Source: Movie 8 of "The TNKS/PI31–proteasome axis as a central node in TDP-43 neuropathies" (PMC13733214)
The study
The authors use cultured cells, mouse neurons and a transgenic mouse expressing human TDP-43 with the ALS-linked A315T mutation (Prp-TDP-43 A315T) to ask how TDP-43 and the enzyme tankyrase (TNKS) relate to proteasome activity and to proteasome movement in axons.

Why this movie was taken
It is one of four movies (5 to 8) of transgenic neurons given only the solvent DMSO; other movies show wild-type neurons and neurons given the TNKS inhibitor XAV939. Primary motor neuron cultures were made from the spinal cord of E12.5 mouse embryos (about 60% of cells carry a motor neuron marker) and imaged live after 6 days in culture by spinning-disc confocal microscopy. Red is MV151, a cell-permeable fluorescent probe that binds the catalytic subunits of active 20S proteasomes. Single panel. Stated interval 0.5 s per frame; 361 frames, printed clock 0:00 to 3:00 (taken as min:s). Scale bar 15 µm.

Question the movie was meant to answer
Do labelled proteasomes move along the axon in such a neuron, and if so in which direction, how far and how fast?

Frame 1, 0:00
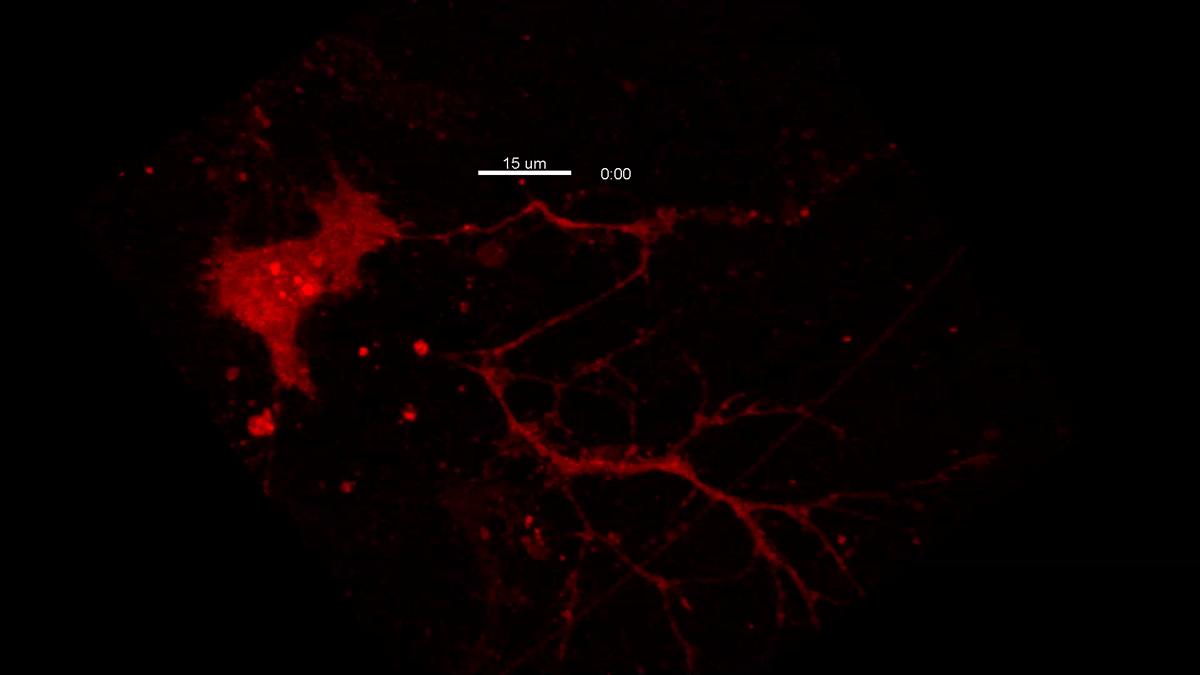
This culture holds a spinal neuron, perhaps a motor neuron, that carries human TDP-43 A315T and has received only solvent. MV151 binds the catalytic subunits of active 20S proteasomes, the protease cores that degrade proteins, mostly ubiquitin-tagged ones when capped as 26S. Axons are too long for diffusion alone to supply them, and in other neurons proteasomes also travel along microtubules, driven by kinesin and dynein, partly by associating with membrane vesicles. The movie asks whether labelled proteasomes do so here, in which direction, how far and how fast.

At the start, the probe fills the broad, spiky-edged cell body and continues at lower intensity into a thin process that reaches a branch point roughly 40 µm away. From there it appears to continue into a thicker, heavily branched arbor, though a second cell's neurites could be joining it. Active proteasomes thus seem to be spread through soma and neurites, mostly as a diffuse pool. The micron-sized spots in the soma far exceed single proteasomes, so they are probably clusters, or probe trapped in lysosomes; similar spots off the cell are probably debris or probe aggregates. A small swelling along the thin process is a candidate cargo, but one frame cannot show movement, nor identify the axon with certainty.

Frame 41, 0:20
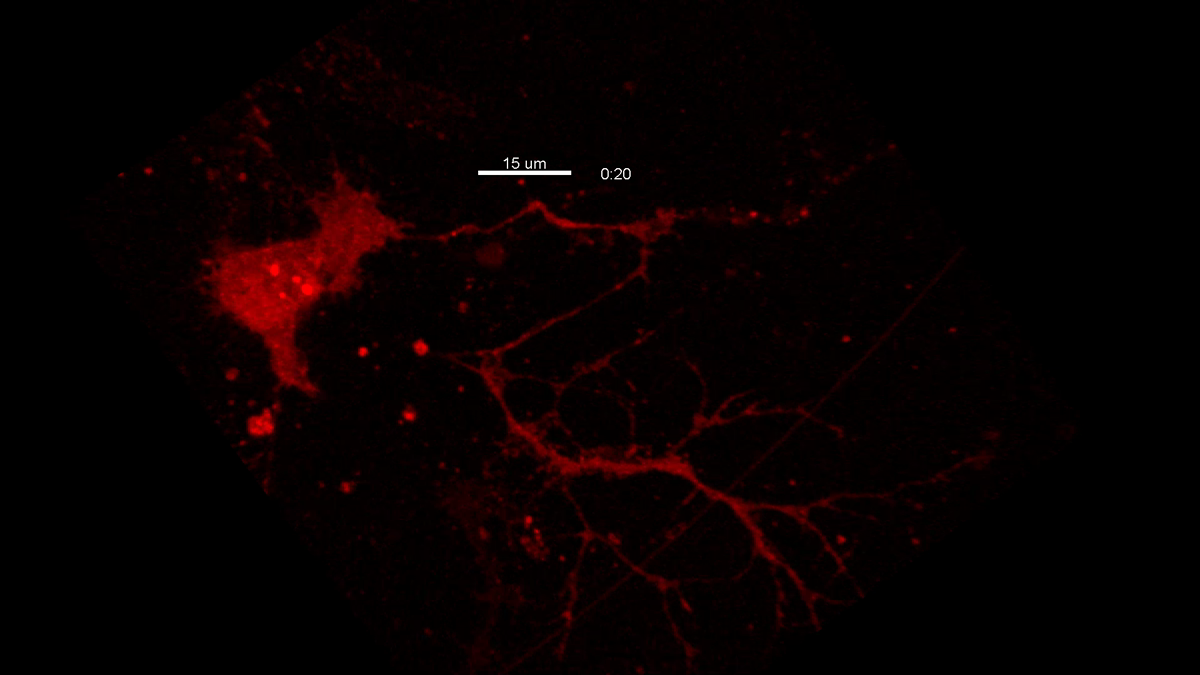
The neuron moves two small proteasome-rich points slowly toward the cell body over these 20 s, while the rest of its resolvable signal stays put. The brighter one leaves the swelling in the thin process and travels about 2.3 µm, at roughly 0.1 µm/s with a slightly faster step near the end. A fainter one sets out from the bend farther along the process and covers about 3.4 µm, at up to 0.25–0.3 µm/s, before slowing. Each can be followed without a gap, so this is displacement rather than a new spot brightening alongside.

The swelling and the bend stay where they are, so the neurite itself is not sliding. Slow dynein-driven cargo is the likeliest cause, but nothing here reports the motor. Fast motor cargo, at about 1 µm/s in other neurons, would have covered some 20 µm, and no resolvable spot does so. The spots in the soma and the arbor hold still, as expected of large clusters or probe-filled lysosomes; a diffuse pool could still exchange unseen.

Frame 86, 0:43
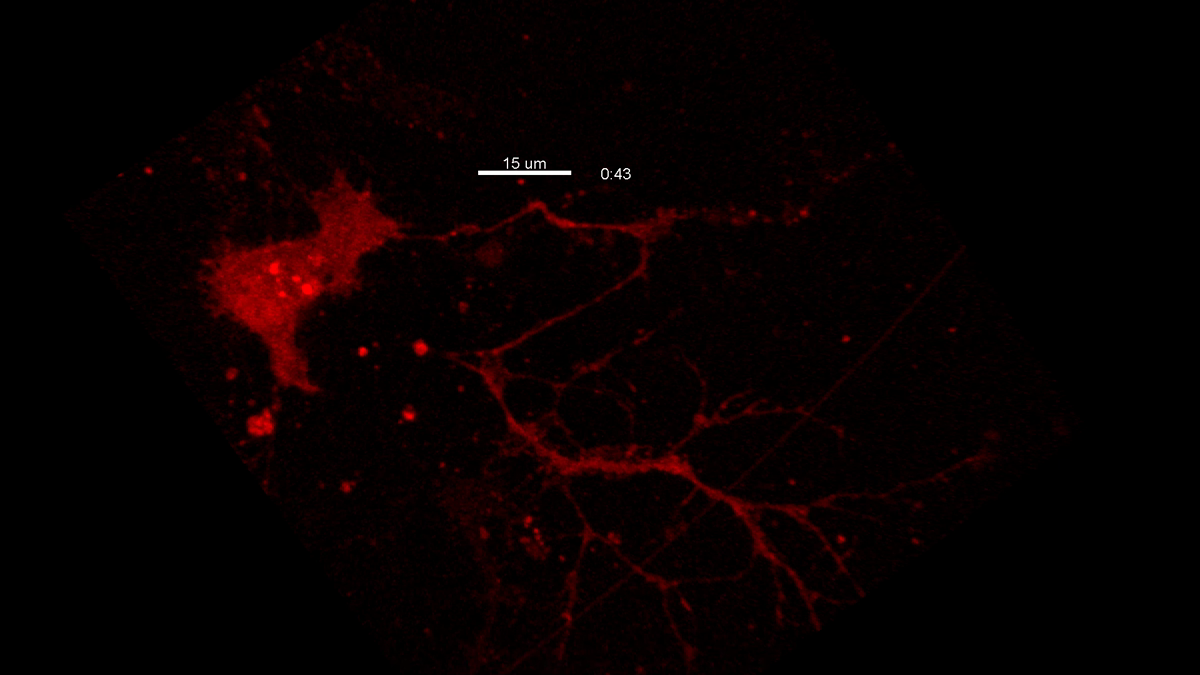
The two moving points have both paused. The brighter one stays about 2.5 µm on the soma side of its swelling, with no net shift over 23 s, and the fainter one nearer the bend wavers within about half a micrometre. A pause after a slow directed move fits cargo that has detached from its motor or become tethered, and it shows that the drift toward the soma is not a steady flow of the neurite's contents. Whether dynein carried them here remains a guess.

The spots in the faint, beaded process beyond the branch point keep their places, as do those in the soma. If the distal ones lie inside that neurite, they are probably clusters held at varicosities. Soma, arbor and fine twigs all fade by a few per cent together, which is what bleaching does, so it is no evidence that active proteasomes are leaving. Smaller or dimmer moving particles could still be hidden in the diffuse signal.

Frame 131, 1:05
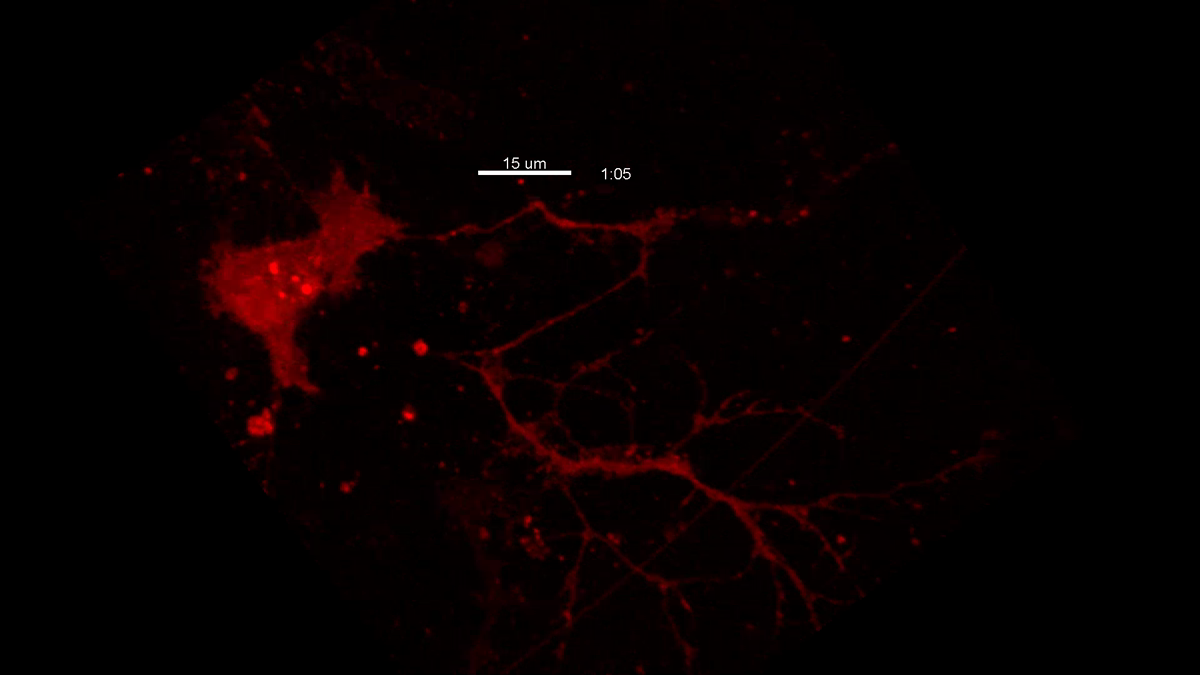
The brighter point in the thin process reverses: it moves about 1 µm away from the cell body by about 0:51, waits a few seconds beside the swelling, then returns toward the cell body and is back at its earlier place by 1:05. Both legs run at up to about 0.15 µm/s. A back-step followed by a return suits a cargo held by opposing motors, such as kinesin and dynein, better than a one-way flow of cytoplasm or membrane, though the motors are not visible. The second bright spot a couple of micrometres nearer the soma is a fixed nub on the process, which stays put as the point moves relative to it. The swelling also stays put, so the neurite is not sliding.

The fainter point nearer the bend creeps by half a micrometre or less. The spots in the soma and along the beaded distal process hold their positions, which supports stationary clusters or probe-filled compartments. Signal has now fallen by about 5% in soma, arbor and twigs alike, as expected of bleaching.

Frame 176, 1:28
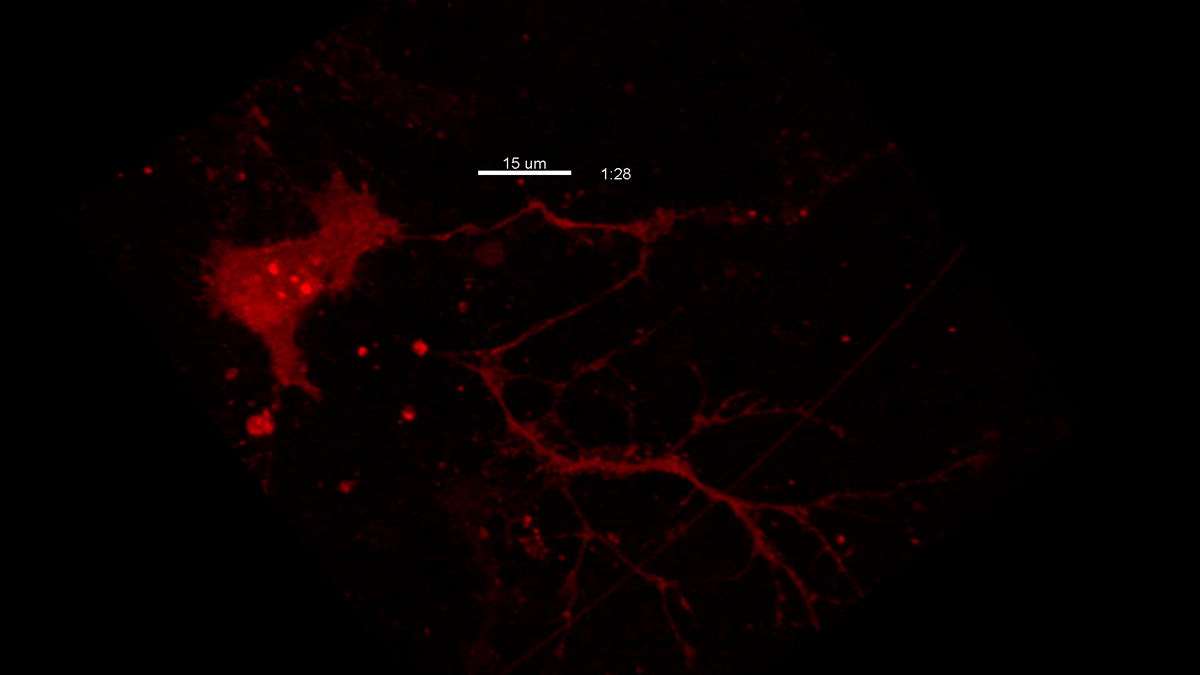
The brighter point resumes its way toward the cell body. It covers a little over 1 µm between about 1:05 and 1:20 and then halts beside the fixed nub in the thin process, while the swelling stays behind. It is now nearly 4 µm on the soma side of that swelling. Drift of the field, about 0.1 µm so far, does not explain this.

Since 0:00 this point has gone about 3.5 µm net toward the soma, near 0.04 µm/s, in a move, a pause, a step back and another move. That pattern supports slow, interrupted retrograde transport, perhaps by dynein on a cargo that mostly pauses, and it makes sliding of the neurite unlikely. Its halt at the nub suggests a place where cargo is caught or tethered. The fainter point nearer the bend also edges toward the soma, by under 1 µm, although a faint fixed spot beside it blurs its track. The spots in the beaded distal process and the main arbor remain in place.

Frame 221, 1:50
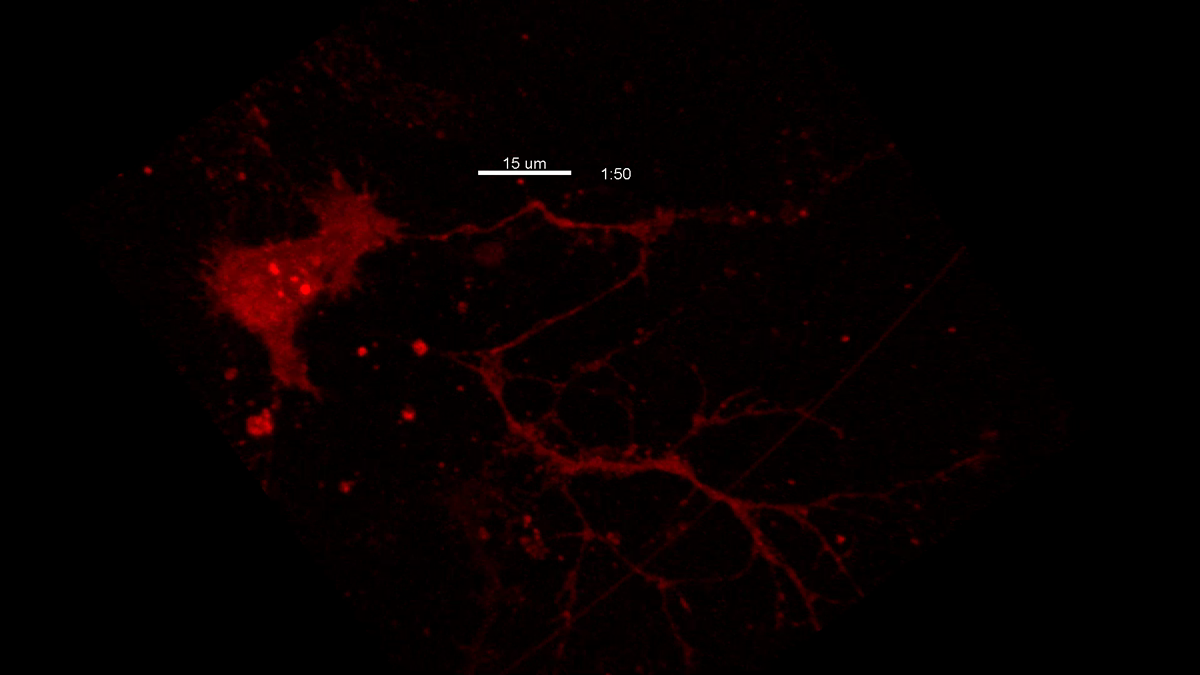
A second proteasome-rich point separates from the nub at about 1:34 and steps toward the cell body, then halts about 2 µm ahead of the brighter point. The brighter one stays at the nub, nearly 4 µm on the soma side of the swelling. What looks like a short streak is therefore two points in line. The new one could have been resting in the nub all along, or have split from the brighter cargo while the two overlapped; the frames cannot tell these apart.

Two neighbouring points, one leaving while the other remains, are hard to explain by movement of the neurite as a whole, and suit separate cargoes that attach and release independently. The fainter point nearer the bend creeps on by about half a micrometre. The larger spots in the soma and the beads beyond the branch point hold their places, so most of the resolvable pool remains stationary. The diffuse pool could still be exchanging unseen.

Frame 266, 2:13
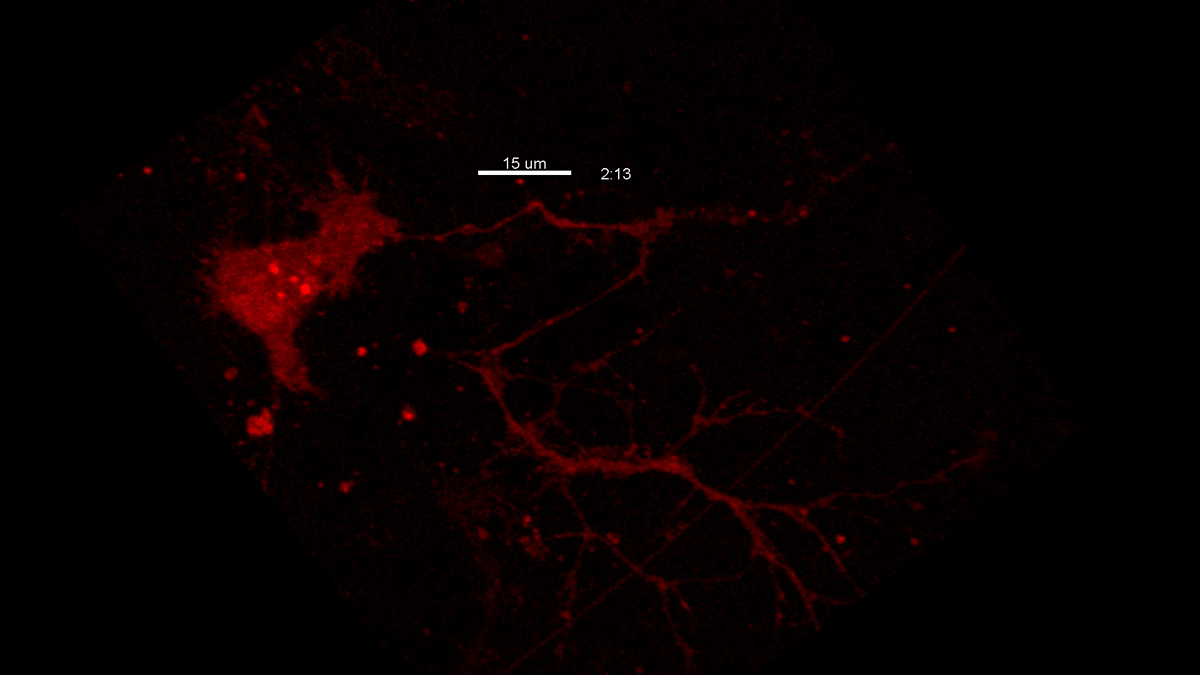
The two points near the nub go on toward the cell body one after the other. The leading one makes a quick step of about 1 µm at roughly 1:57–2:02, at about 0.2 µm/s, then creeps on, for some 1.6 µm in all. The brighter one ends a stall of about 45 s at around 2:05 and moves about 1 µm, so that it now passes the nub. They remain about 2.5 µm apart. Stepwise moves at different times suggest that each cargo engages its motor, probably dynein, independently, and that the nub delays cargo without blocking it.

The fainter point nearer the bend advances by less than half a micrometre. Beyond the branch point, the two brightest beads keep their places. Fainter ones between and beside them are harder to see, but soma, arbor and twigs have all lost roughly a fifth of their signal, mostly from bleaching, so this is not evidence of proteasomes leaving.

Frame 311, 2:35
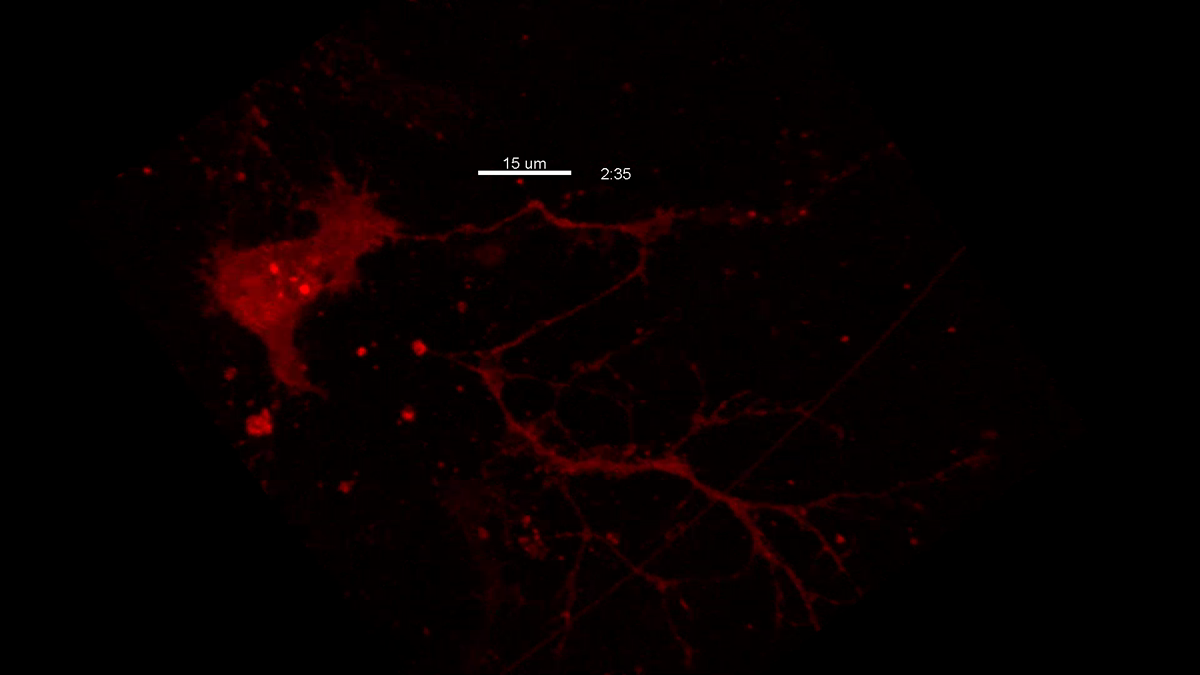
The brighter point now makes its longest advance so far, just over 2 µm toward the cell body, most of it between about 2:20 and 2:33 at roughly 0.15 µm/s. It closes on the leading point, which has slowed to a creep, and by 2:35 the two sit side by side about 1 µm apart, well past the nub. They have not dispersed; they only look faint in single frames. The later cargo catching up with the earlier one again shows them moving independently, as motor-borne cargoes would.

The fainter point on the far side of the swelling has begun to move again too, by a little over 1 µm in the same direction. The soma spots and the two brightest beads beyond the branch point hold their places, so these clusters or probe-filled compartments have stayed essentially immobile for over two and a half minutes. Nothing resolvable makes a fast run along any neurite.

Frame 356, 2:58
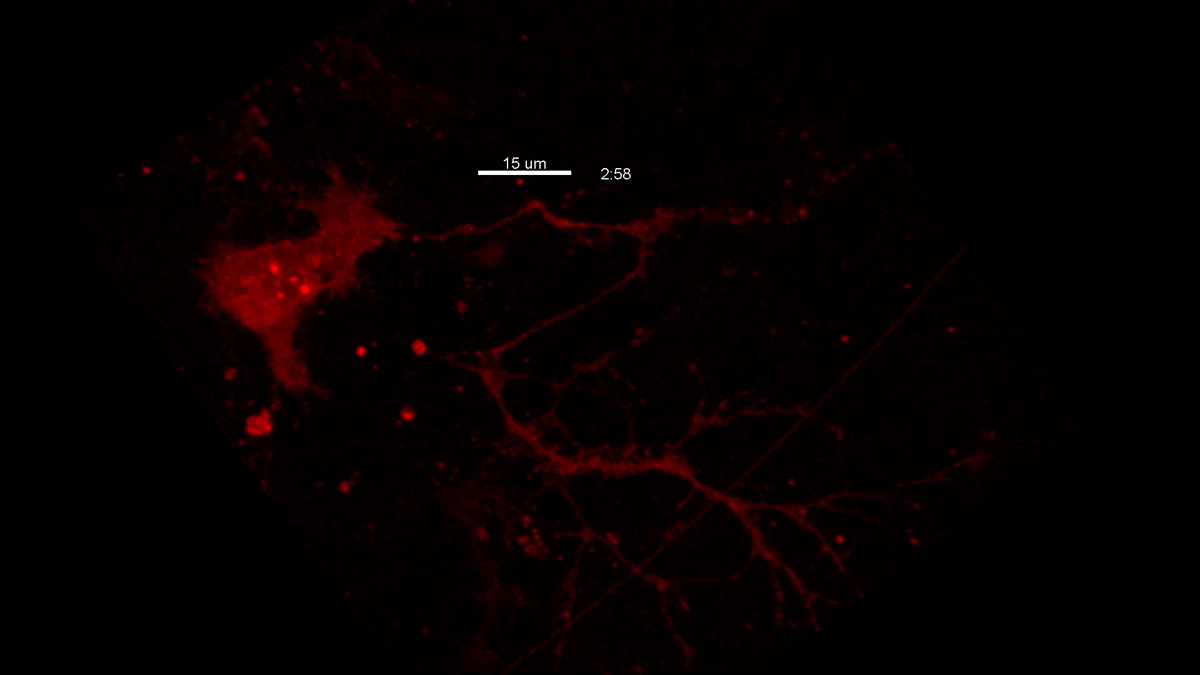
The two points in the thin process come together. They stay about 1 µm apart until about 2:43, then become a single point that stops some 8–9 µm on the soma side of the swelling. That point is about twice as bright as either was just before, although the whole cell is still bleaching, so it is probably both cargoes lying together; whether they fused or merely overlap cannot be told. The brighter cargo can be followed from the swelling to here, about 8 µm in three minutes.

The fainter point makes its fastest run in the same seconds, over 3 µm toward the soma at up to about 0.3 µm/s, and reaches the swelling from its far side. The swelling thus looks like a stop on the route as well as the place the first cargo left.

The soma spots, the main arbor and the brightest bead beyond the branch point keep their positions. This neuron therefore shows slow, interrupted transport of a few cargoes toward the soma, probably by dynein, while most of its labelled proteasomes are diffuse or held in clusters. One neuron cannot tie this to TDP-43 A315T or tankyrase, and the axon is not identified.

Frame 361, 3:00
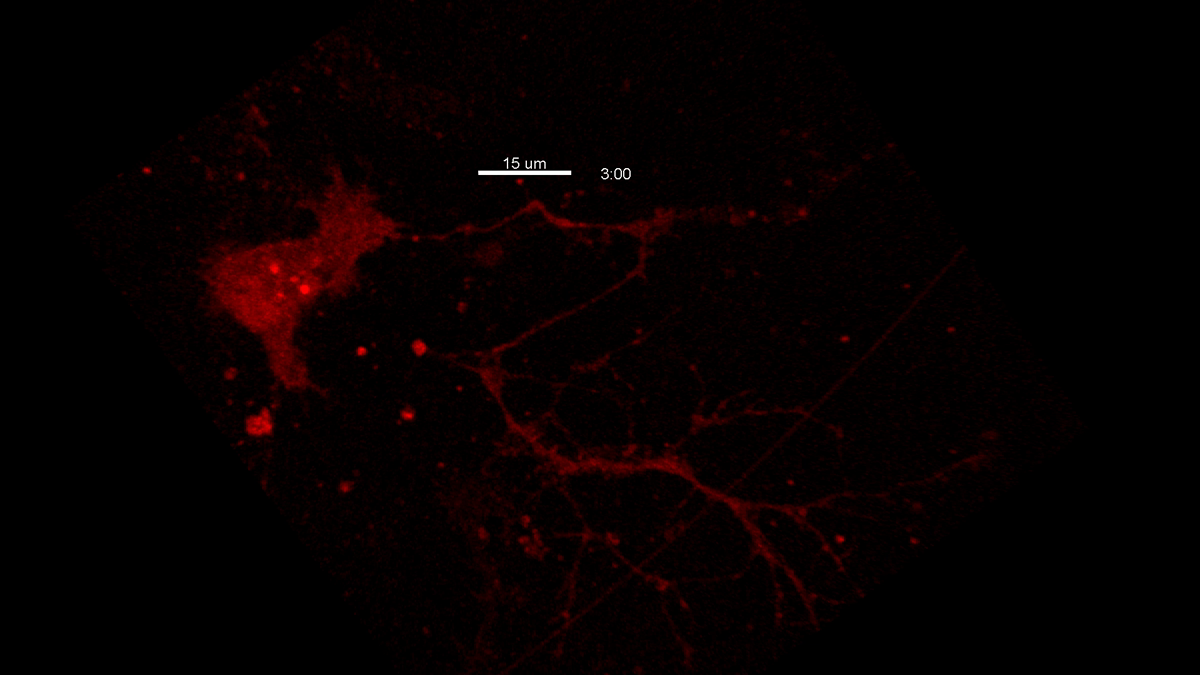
The neuron makes no visible change in these last 2 s. The point in the thin process close to the soma, where the two cargoes came together, stays in the same place, whereas cargo running at about 1 µm/s would have moved some 2 µm, which would be resolvable here. It is paused or anchored short of the cell body, as each of its cargoes has paused before, so a stop now does not mean that its transport is over. The fainter cargo has merged with the signal of the swelling and cannot be told apart from it.

The soma spots and the brighter beads beyond the branch point also hold still. The soma and fine twigs look grainier at the very end, but this is image noise and does not mean active proteasomes have been redistributed. The conclusion at 2:58 stands: most resolvable proteasomes are stationary, and a few cargoes move slowly and intermittently toward the soma.

